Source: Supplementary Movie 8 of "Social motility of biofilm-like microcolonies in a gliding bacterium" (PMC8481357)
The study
The authors grow F. johnsoniae in small sessile drops of medium on glass under fluorinated oil, film the drops for up to a day, and use mutants, an inhibitor and computer simulation to study multicellular aggregates, which they call microcolonies.

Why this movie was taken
It is part of the test of whether microcolony behaviour needs energy. The strain is fjoh_0352, a transposon mutant in a wzz homolog predicted to act in building the O-antigen of lipopolysaccharide. At 12 h after inoculation, with microcolonies already formed, 10 µM CCCP was added; it uncouples the proton motive force, which powers gliding of single cells. Movie 7 shows the same strain without CCCP, at 6-12 h. Single panel, bright-field, 6× magnification, no fluorescent marker. The drop was 2 µl on a spot 2 mm across. Frames are 5 min apart, covering 15 to 22 h after inoculation. No clock or scale bar is visible in the frames supplied.

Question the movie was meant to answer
How do the microcolonies of this mutant behave over time in the presence of CCCP?

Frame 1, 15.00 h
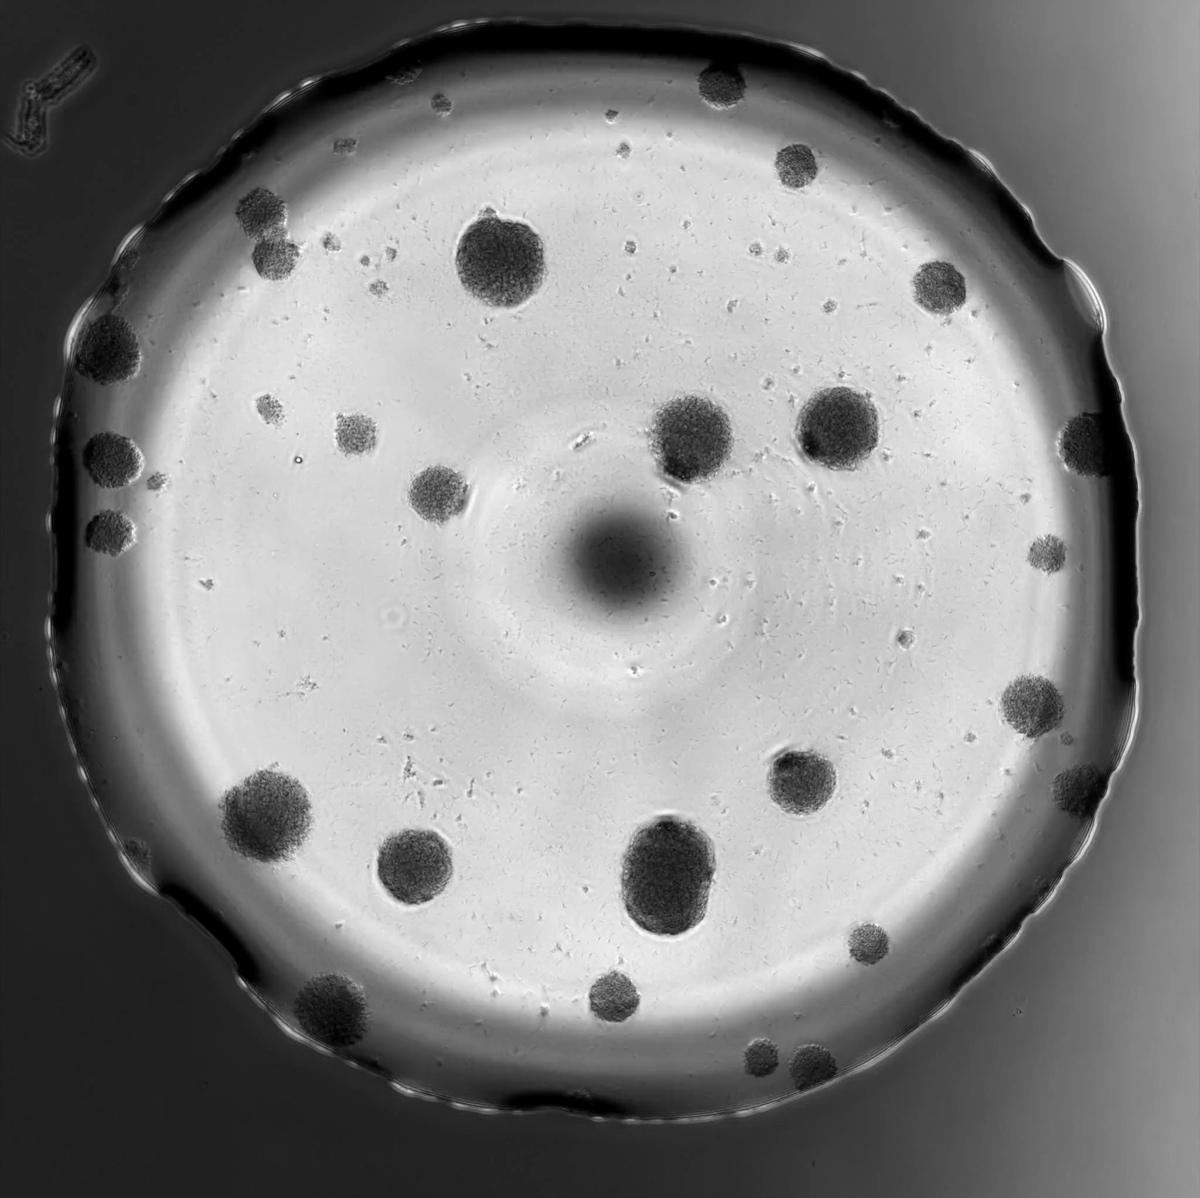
Each dark disc is a microcolony, a dense aggregate of rod-shaped F. johnsoniae cells that scatters light more strongly the thicker it is, surrounded by single cells and small clusters in the medium. In this species, the proton motive force drives motors in the cell envelope (GldL and GldM), which move adhesins such as SprB along the cell surface so that the cell glides. Microcolonies could move by pooling this activity, or they could be carried by flow and held together by adhesion alone. The wzz-homolog mutation probably alters the O-antigen on the cell surface, and so how cells stick to each other and to glass. CCCP lets protons leak across the membrane, so the test is which behaviours survive without that energy; ATP synthesis and growth should suffer too.

By now the cells have had about 3 h of CCCP, and the microcolonies remain compact and mostly round, so cohesion has not collapsed. They range from small clumps to large spheroids, both inside the drop and along its edge. Two near the edge touch but keep separate outlines, while one large oval may be an incomplete fusion; its history is not visible. A single frame cannot show whether anything is moving, but these contacts are good places to look for merging.

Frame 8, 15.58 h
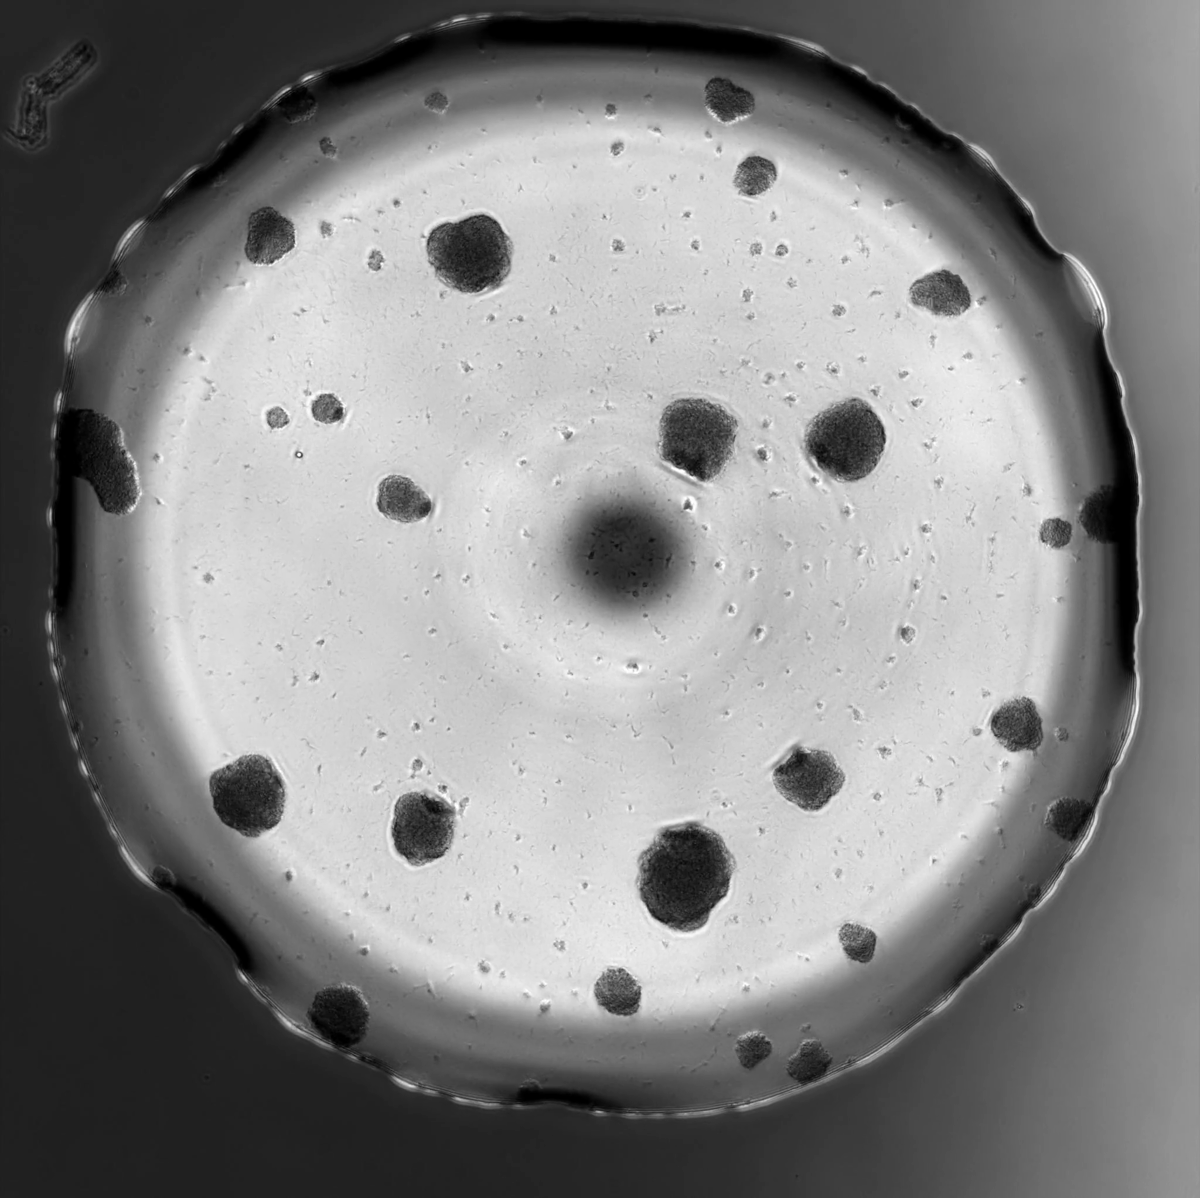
The microcolonies are moving, tightening and merging despite the CCCP. The touching pair near the edge fuses within about 25 min. Three aggregates farther along that edge come together stepwise, the last joining after about 15.4 h, to form one elongated body. The large oval becomes rounder, which fits the incomplete fusion suggested earlier.

Many microcolonies lose their fuzzy rim and shrink in outline, becoming smooth but lumpy. Their peripheral cells have probably been drawn inward, though some may have detached, and a focus shift could sharpen edges but not cause fusion. Adhesion alone could round or fuse aggregates in contact, much like surface tension in a droplet. However, the microcolonies drift in different directions and develop changing lobes, which uniform flow does not explain. Gliding cells may still be pulling, if uncoupling is incomplete or wearing off; local flow remains possible, and the frames do not measure the proton motive force.

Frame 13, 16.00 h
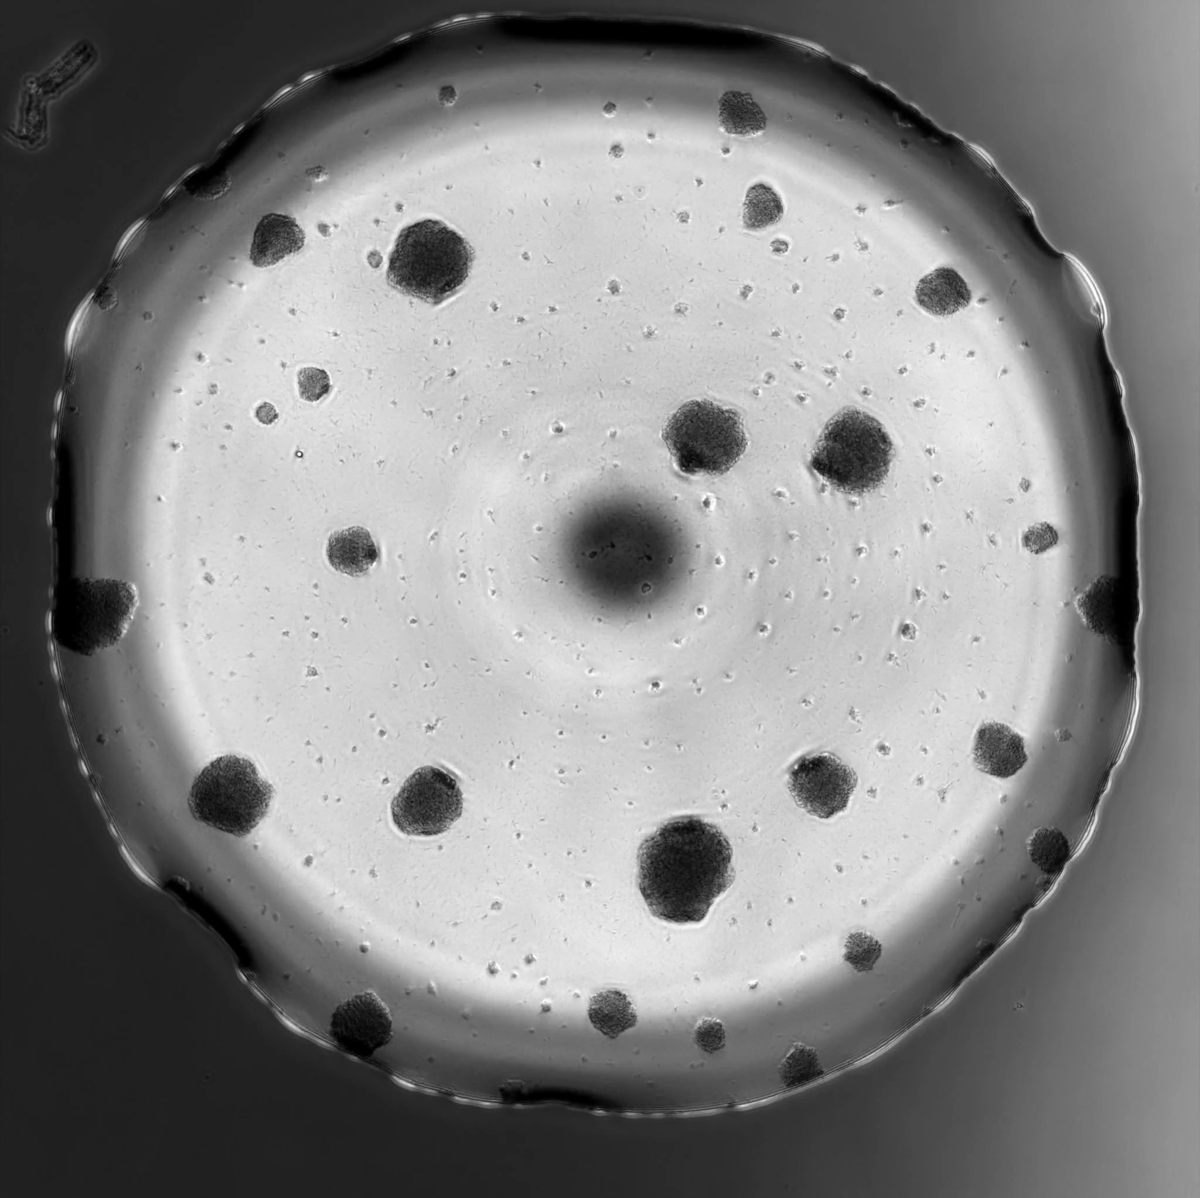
The microcolonies still move substantial distances about 4 h after CCCP, and they do so in bursts. The elongated edge body first pulls itself into a compact mass, then accelerates along the drop edge after about 15.75 h. Taking the drop as 2 mm wide, it covers very roughly 150 µm in 5 min at its fastest, then slows.

Its interior neighbour also migrates, but nearby smaller aggregates drift the opposite way. Across the drop, another edge microcolony slides far along the boundary while the small one beside it barely shifts. One uniform or circulating flow would not do this, which strengthens the case for self-driven movement, probably residual gliding by many cells pulling out of balance; local flows at the oil interface remain possible.

No large microcolonies fuse now, though one in the lower interior seems to absorb small satellite clusters as it moves. Adhesion could retain such clusters on contact, but hardly explains the long-range travel.

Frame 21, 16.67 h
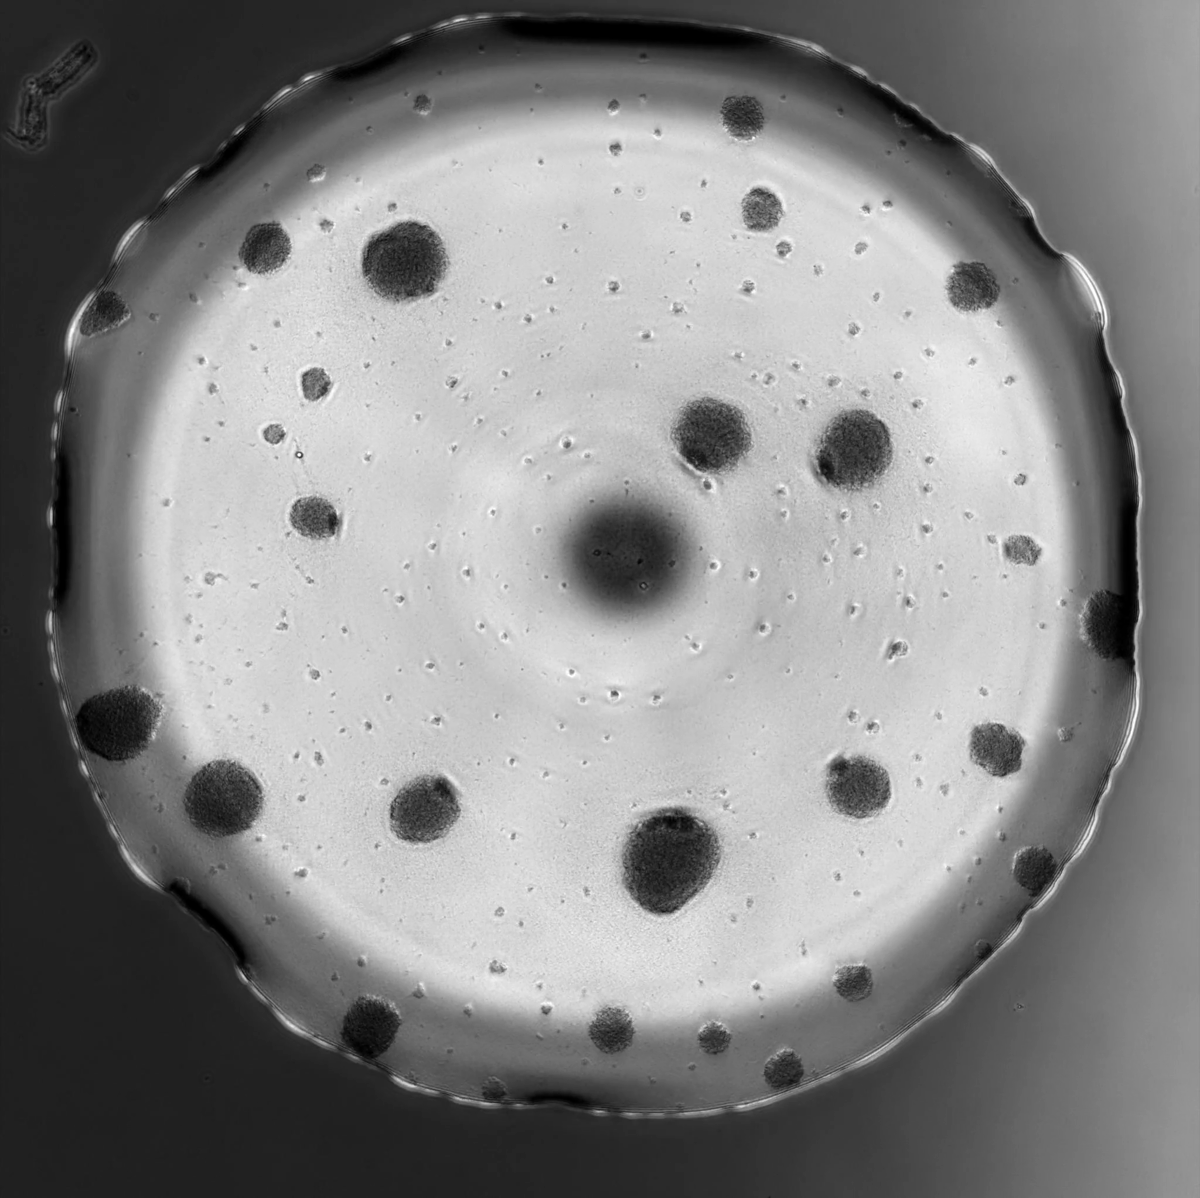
The microcolonies are still travelling and merging more than 4.5 h after CCCP, but most are settling into smoother, less lobed outlines, though several stay oval. The fast edge body brakes: it covers very roughly 100 µm in the first 5 min, then slows and almost stops after 16.25 h, just short of its interior neighbour, and they do not fuse. As it slows, another burst begins: a smaller edge microcolony slides along the rim and, between about 16.4 and 16.6 h, joins a small aggregate that had barely moved, making one wedge-shaped body. A large interior microcolony also takes up a touching satellite by 16.25 h.

Interior travel becomes uneven. A few microcolonies still cover about 50-90 µm, while others shift only about 10 µm and many small clusters between them stay in place. This again argues against bulk flow, unless those clusters are stuck to the glass. Smoothing fits adhesion between cells, perhaps helped by inward-moving cells, whereas the staggered bursts fit residual, unbalanced gliding forces. Local flow at the rim could still contribute to the edge movements.

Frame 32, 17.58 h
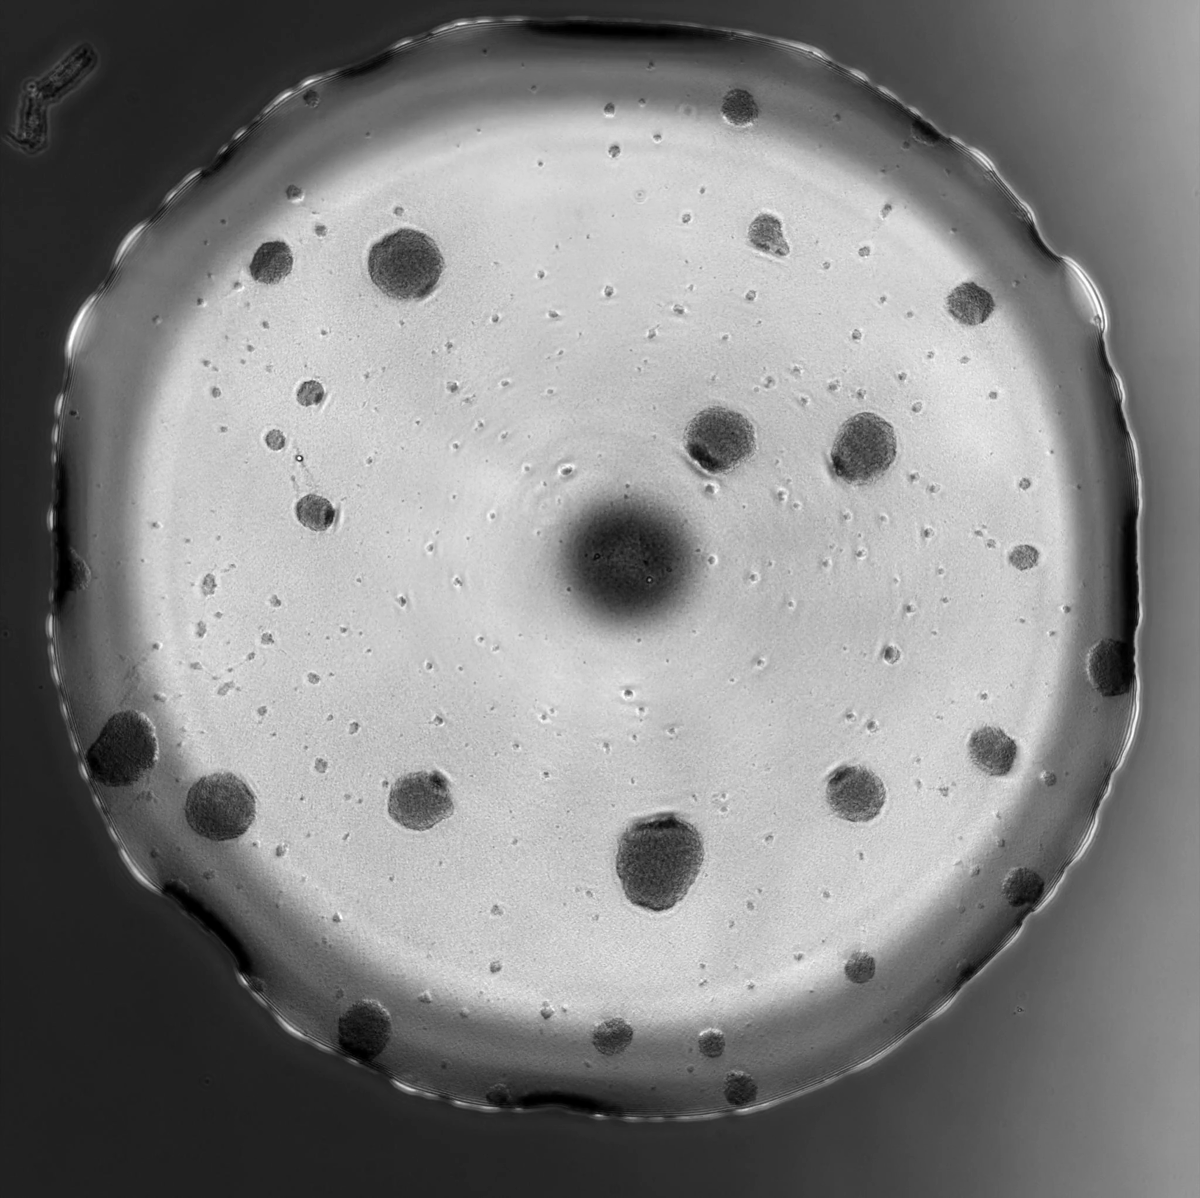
Most interior microcolonies have now nearly stopped travelling, and they shrink and pale together. Between 4.7 and 5.6 h after CCCP the large interior ones lose about a tenth of their diameter, and the light each blocks falls by roughly a third. Tighter packing by adhesion alone should make a body darker, so the microcolonies are probably losing cells or scattering material, by detachment, lysis or a change in the cells themselves. The medium around them keeps its brightness, which makes an illumination change unlikely.

Movement persists mainly at the rim. The wedge-shaped merged body travels very roughly 450-500 µm along the edge, if it is the same body now partly hidden in the dark margin. It speeds up until about 17.1 h, pauses, then covers more than half the distance after 17.4 h. A microcolony on the opposite rim also moves mainly late, circulating in the other sense, while the lower-edge one drifts steadily past a nearly stationary neighbour. This excludes a single circulating flow, but confinement to the rim makes interface-driven flow more plausible than before; residual gliding remains possible.

One small interior aggregate joins a satellite cluster late, giving it a lobed outline. The earlier edge body and its neighbour still have not fused, so mere proximity does not produce merging.

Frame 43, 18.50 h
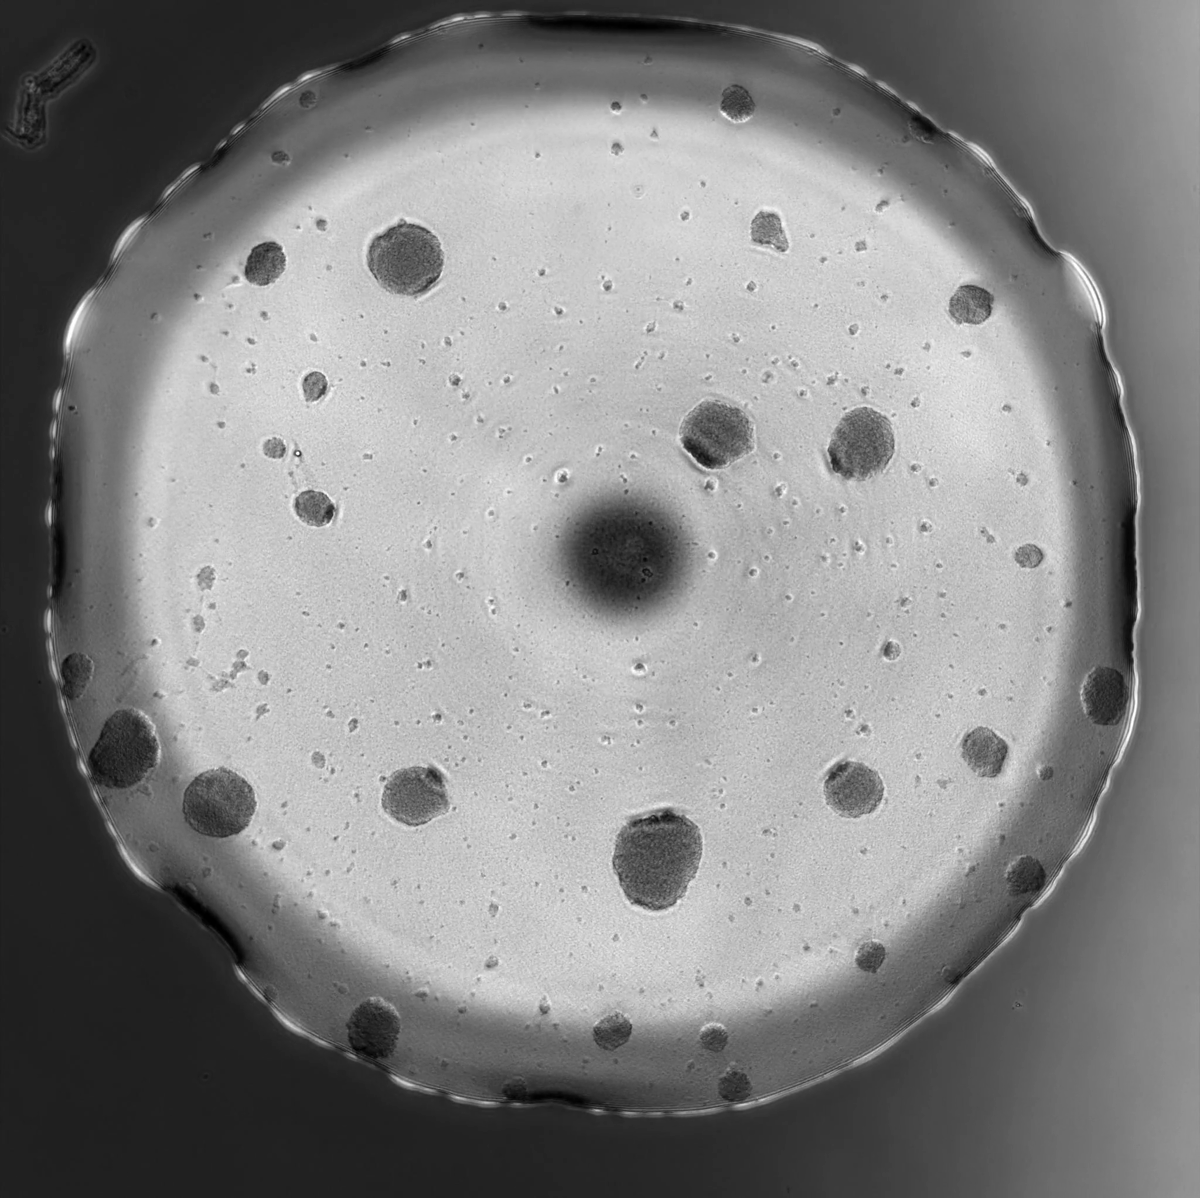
The microcolonies are largely settling by 6.5 h after CCCP: most large interior ones stay in place, and their shrinking ends near 18.0 h, after which they widen by about 2%. They go on paling, though more slowly, so material or scattering is still being lost from bodies that hold together. Adhesion could explain that cohesion.

Small clusters also gather. Near the large edge body, several joined by fine threads draw together between about 17.8 and 18.1 h and lock into a short beaded chain, so cells or matrix can still pull or stick clusters together at short range. Loose bodies elsewhere begin to increase after about 18 h.

The rim movement is fading too. The probable wedge-shaped body emerges from the dark margin and covers very roughly 200 µm, mostly before 17.9 h, then almost stops just short of the large edge body without fusing. The opposite rim microcolony moves about 65 µm and stops after about 18.0 h. Both drift toward the same side of the drop, so a tilt or interface flow could carry them.

A much smaller rim aggregate behaves differently: it travels about 150 µm one way, pauses near 18.0-18.2 h, then returns most of the distance. Reversal rules out steady flow there, but fits either residual gliding or fluctuating local flow. The overall slowing could reflect waning energy supply or stronger adhesion; the frames cannot separate these.

